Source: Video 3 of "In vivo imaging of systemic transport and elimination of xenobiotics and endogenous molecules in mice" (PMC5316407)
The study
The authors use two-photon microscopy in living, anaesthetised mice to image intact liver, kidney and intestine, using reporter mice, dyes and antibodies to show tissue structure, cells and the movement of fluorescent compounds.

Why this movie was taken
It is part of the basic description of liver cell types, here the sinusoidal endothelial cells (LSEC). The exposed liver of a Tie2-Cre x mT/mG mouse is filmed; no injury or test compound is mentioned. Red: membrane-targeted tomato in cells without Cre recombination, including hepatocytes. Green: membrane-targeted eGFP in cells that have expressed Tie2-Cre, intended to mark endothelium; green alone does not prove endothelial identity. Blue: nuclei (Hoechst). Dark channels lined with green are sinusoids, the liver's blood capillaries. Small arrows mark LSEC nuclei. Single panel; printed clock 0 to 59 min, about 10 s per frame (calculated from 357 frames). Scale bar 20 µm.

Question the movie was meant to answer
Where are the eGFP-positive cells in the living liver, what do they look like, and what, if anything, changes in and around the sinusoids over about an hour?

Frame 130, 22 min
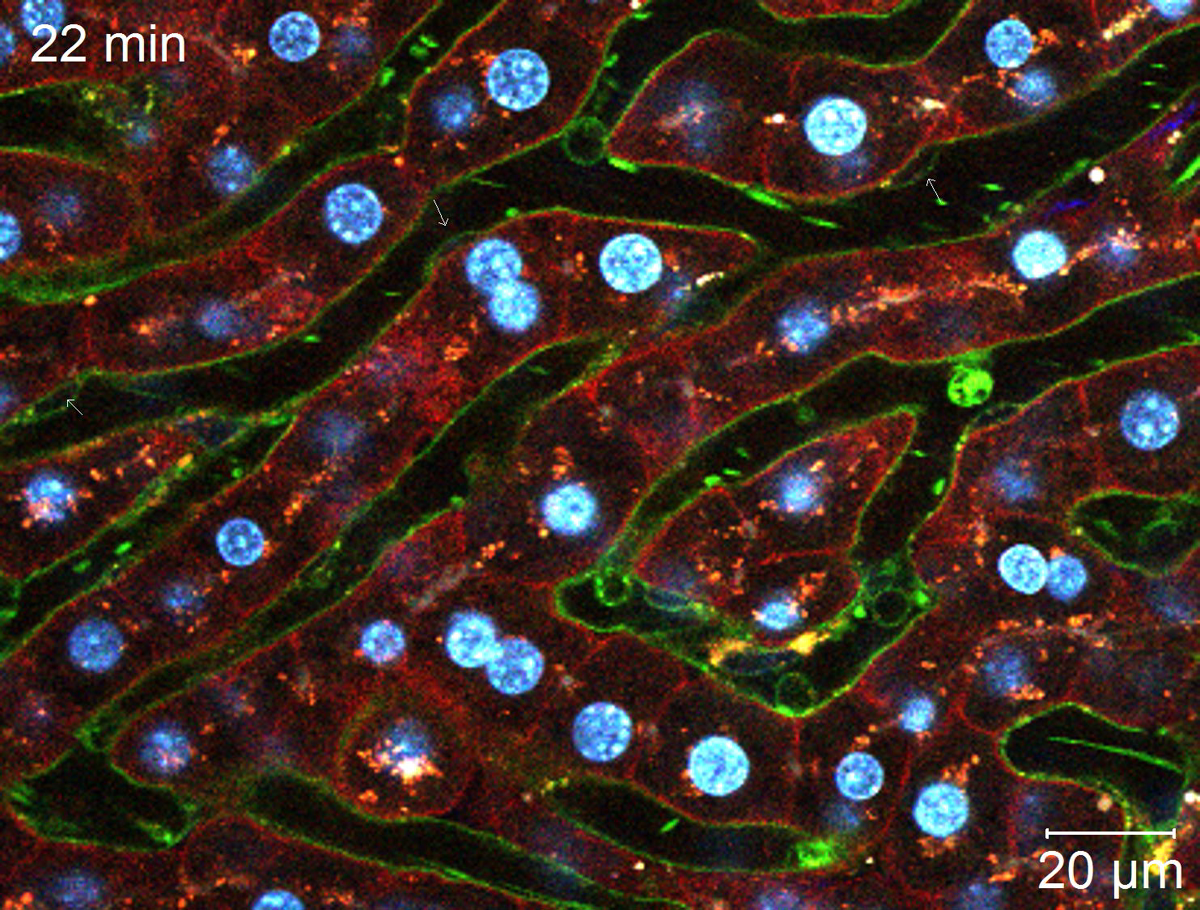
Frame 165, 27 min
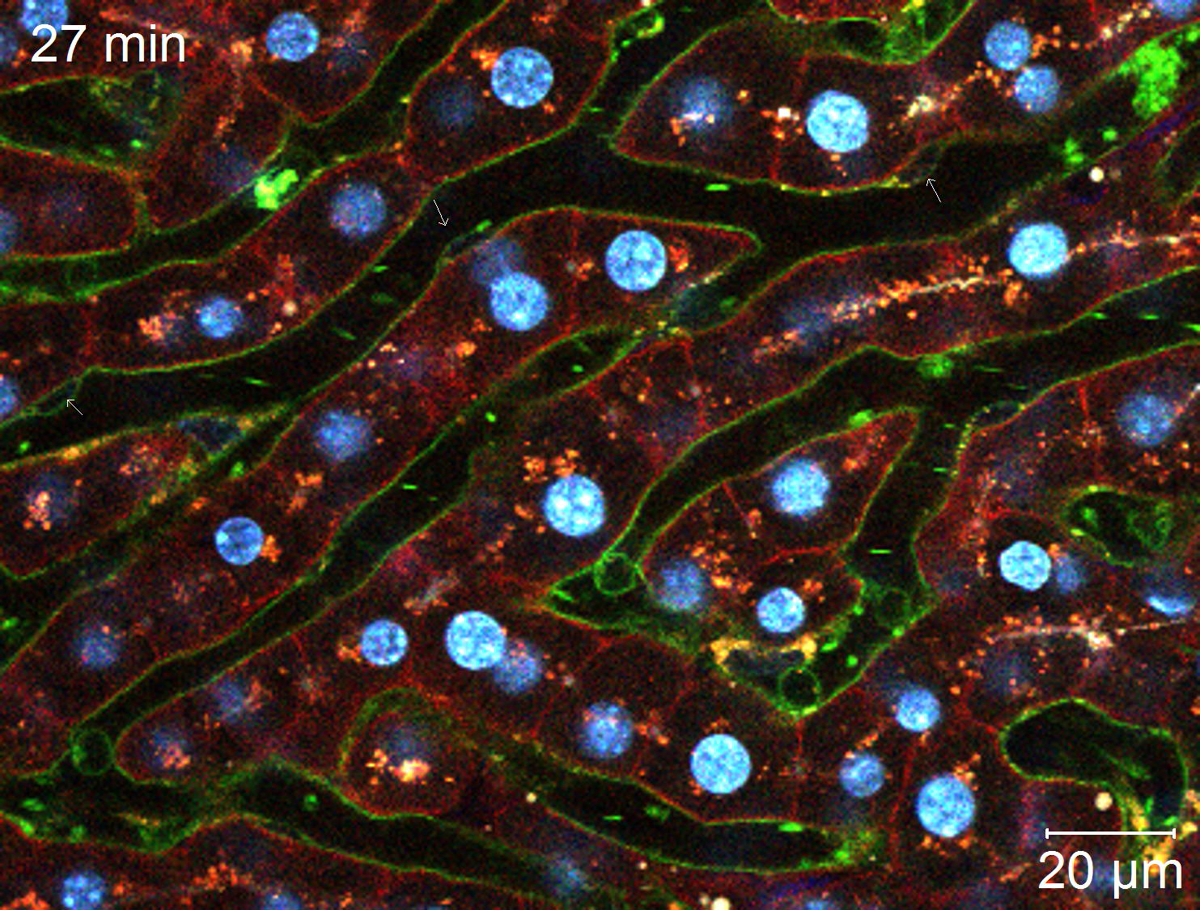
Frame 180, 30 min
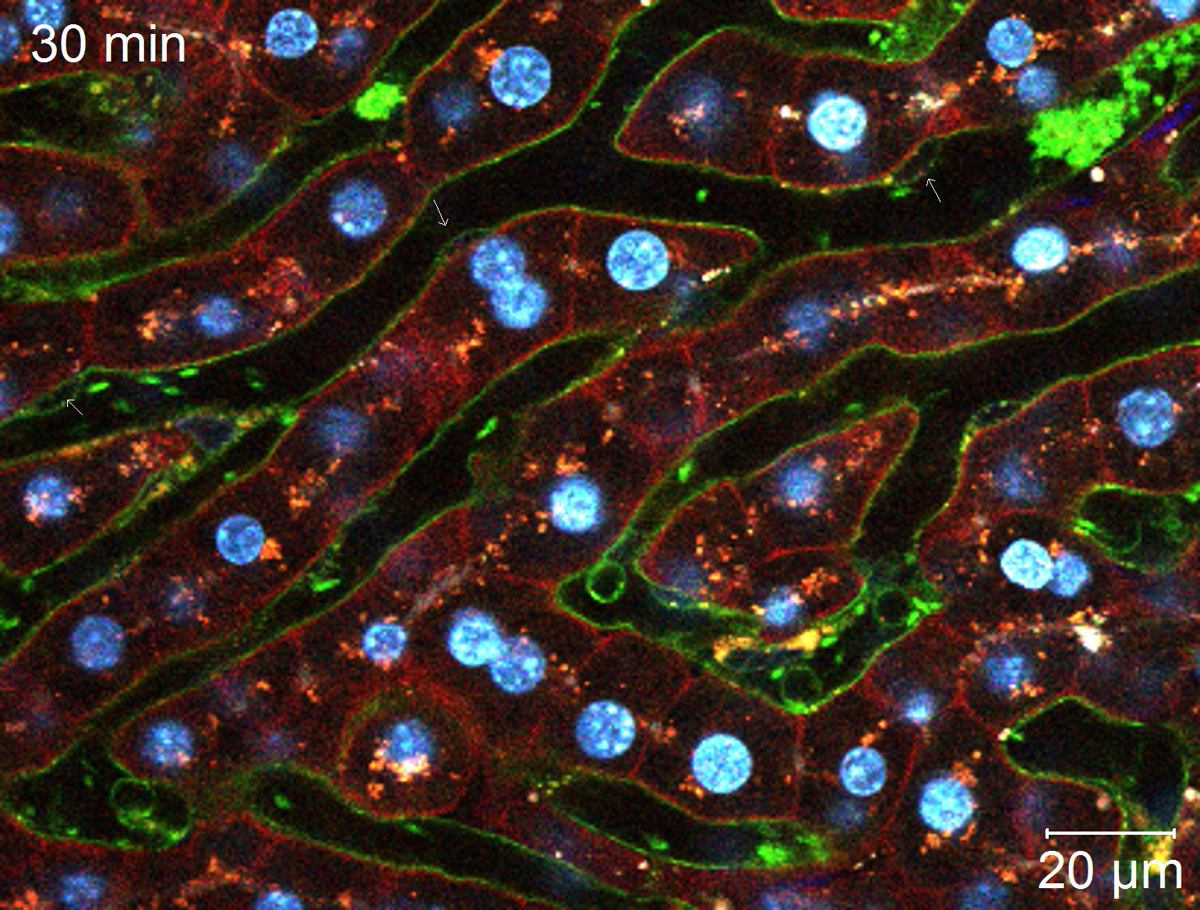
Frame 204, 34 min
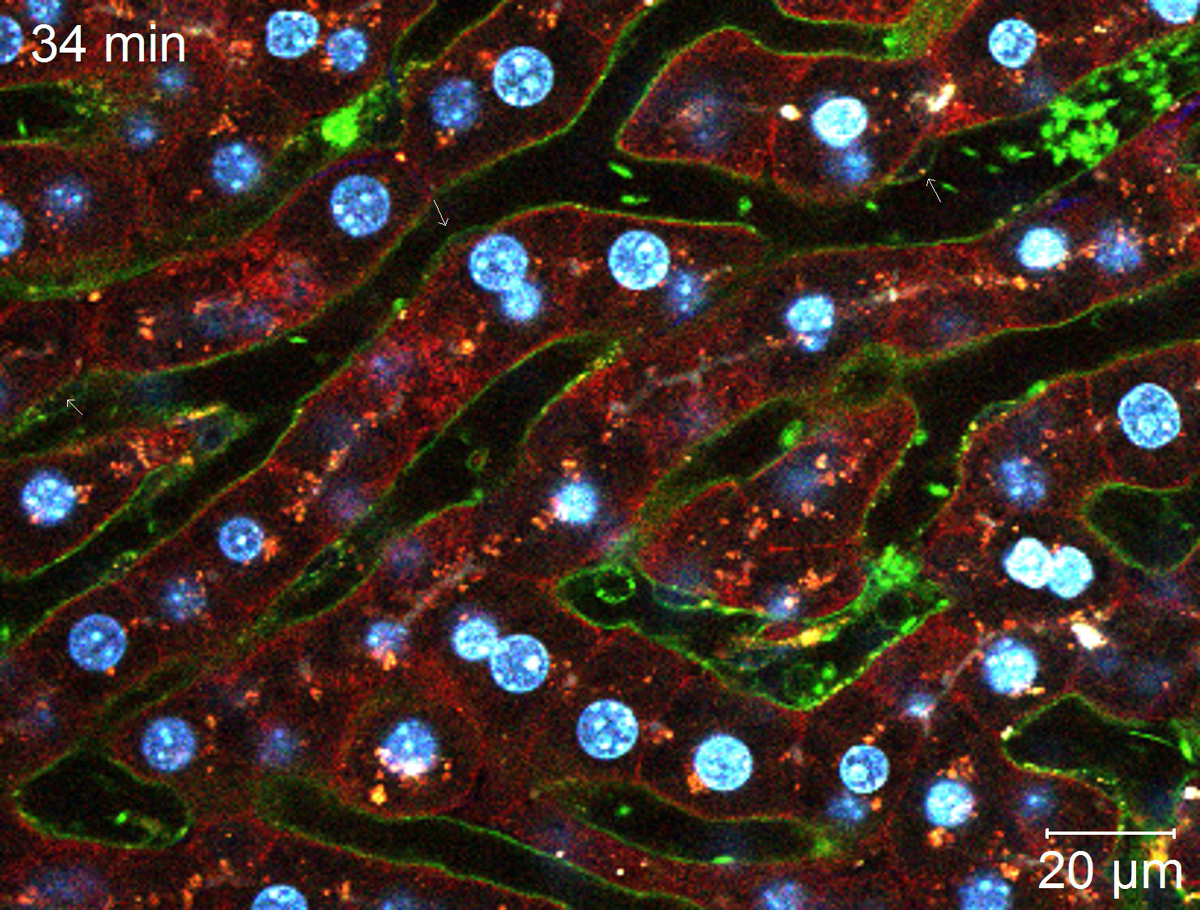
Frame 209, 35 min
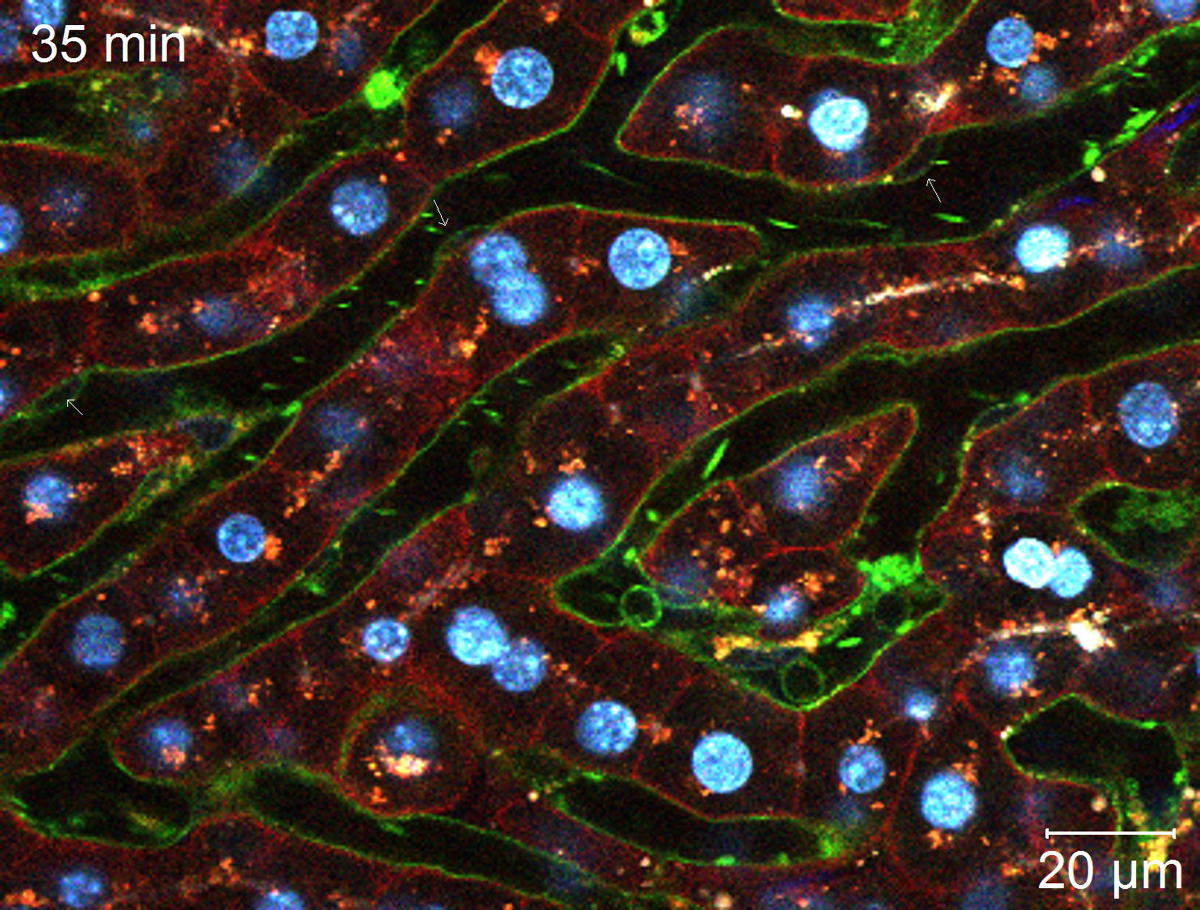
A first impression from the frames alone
Hepatocyte nuclei brighten one after another, with the two nuclei of one cell out of step. Seen: one nucleus of the binucleate cell still shows chromocentres at frame 123. By about frame 130 it is brighter and less round, so onset may be near 22 min, earlier than my summary's 27 min. It then loses texture and saturates; its partner follows, and the nucleus across the canaliculus is very bright by frame 275. Inference: a simple rise in dye entry through the cell surface should reach both nuclei of a shared cytoplasm together. The lag therefore suggests a change within each nucleus (envelope, chromatin accessibility) or unequal light dose. The cell-to-cell order resembles spreading injury, but common exposure with different sensitivity is possible. A focus step near 22 min adds uncertainty.

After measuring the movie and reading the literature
Three liver-cell nuclei brighten; "lag" is mostly focus
In an hour-long film of a living mouse liver, 3 of 24 tracked cell nuclei become much brighter, as many nuclei do near a laser burn in the same paper, but the apparent delay between the two nuclei of one cell is largely because the second nucleus starts out of focus.

The tests that would settle this finding, z-stacks and a death dye, are not in the movie. What can be said is narrower than the first reading.

Three of 24 tracked nuclei become much brighter, and two more rise less. The clearest is the left nucleus of a touching pair: its red display value climbs from about 100 to full saturation, while the 21 other nuclei have a median of 98 and a 95th percentile of 153. Most of those are flat or fade, though several leave the plane and could hide a rise. A gain change cannot explain this, and focus alone cannot explain the first nucleus.

The time course differs from the report. The rise is slow from about frame 100 and steep from about 180, near 30 min. The event at frame 130 is a short depth change that brings the partner into view. The loss of roundness comes from the two outlines merging, and chromocentres remain visible in red at frames 191-226.

The lag is the weak point. The partner and the nucleus across the canaliculus start out of focus, flicker together (r 0.74) and follow a focus index taken from other nuclei. The lag at R=160 is 54 frames by median and 28 by best-focus values, about 9 and 5 min. Against my reading, it does not vanish: the envelope leaves 25-43 frames across four thresholds, and the partner is still dimmer at frame 351. Since the two nuclei were never shown at equal depth, this one pair cannot support a change within each nucleus. Spread between cells is not supported either.

Local injury or stress is the likeliest cause (about 60%), but it is inferred. One canaliculus between the cells brightens and platelets later fill the adjacent sinusoid. In the paper's laser-burn movie, 8 of 10 listed nuclei within 160 px of the burn centre brighten, against 6 of 35 farther away. Those six warn that dye redistribution or long imaging may also do it. The two uninjured liver movies show no comparable change, but one is short and the other has a different display. Cytoplasmic dimming is not specific.

The text passages, Fig. 3 and the legends do not mention it; other figures were not viewed. The nearest opened source is the paper's own burn movie; Hoechst and light toxicity are familiar concerns. What is left as new is small: a few bright nuclei in a nominally uninjured field, and a possible lag in one cell that these pixels do not establish.

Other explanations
1. Focus or drift alone explains all brightness: against it, N1 shows a sharp edge in green and stays visible as a full disc while R goes from 100 to 255. For N2 and N3 it explains much of the onset but not the final level. About 5% for all three.
2. Dye redistribution or retention without injury (for example, lost efflux), or general brightening with long imaging: allowed by the far nuclei in Video 13; against it, only 3 of 24 here rise strongly. About 30%.
3. A true difference between two nuclei of one cell: not excluded. The envelope lag remains 25-43 frames at four thresholds (R=140 to 200) and N2 is still dimmer at frame 351. But equal depth is never shown. About 12-15%, and compatible with 2 or with injury.
4. Unequal light dose: untestable; power and depth for this movie were not found.
5. Two different cells: no membrane is visible between them in red; one cell is likely, unproven.
6. Spread from cell to cell: N2 and N3 reach R=160 at 250 and 254 by median, and the two weaker risers follow no measured path. Not supported, with only 3 strong nuclei.
7. Display gain change: rejected; most of 21 controls are flat or fall.

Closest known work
Nearest opened: PMC5316407 itself, through Video 13 measured here. Same laboratory, organ and display; nuclei brighten at and near a laser burn. Differs: deliberate injury there, none stated here. Left as new: only that it also happens to a few hepatocytes in a nominally uninjured field, and a possible unproven lag in one pair.
PMC11468280 (opened by keyword): discusses toxicity of Hoechst and its excitation light and tracks death with propidium iodide in cultured cells; in vitro, not about two nuclei of one cell.
PMC3599614 (opened; no passage matched; abstract): Hoechst 33342 and SYTO 13 in longitudinal neuron-death imaging.
PMC1977212 (abstract only): injected Hoechst 33342 leaves mouse blood with a 110 s half-life but redistributes over more than 2 h; supports rival 2.
PMC6694703 (abstract only): apical membrane rupture and bile infarcts in cholestasis; similar only in dying cells beside canaliculi.
No paper on asynchronous Hoechst brightening in a binucleate hepatocyte was found in one search. Brighter Hoechst in damaged cells is stated from general knowledge, not sourced.

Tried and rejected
Blue channel: abandoned, near saturation from the start. Onset at 22 min: the trace is gradual, and frame 130 is a brief depth change bringing N2 into view. Loss of roundness: coincides with masks merging. Red edge widths for N1 before frame 200 gave failed fits (18-20 px) and were not used. Cytoplasmic dimming as a death sign: controls dim too. 
Limits of the controls: the 21 were chosen as in focus at frame 1 and several leave the plane later, so brightening in them could be missed; N2 and N3 were chosen because they brighten. Video 4 lasts only 17 min, while the steep rise here begins near 30 min. Video 6 displays nuclei at about G 57, so the G-above-200 test is insensitive there; its 90th-percentile blue moved only from 181 to 189. Video 13 has 4 bright far objects before the burn and 6 at the end, so far counts are unreliable. Uniformly bright objects near (200,28) in the main movie were not identified. The first tracing run returned nothing and was repeated.

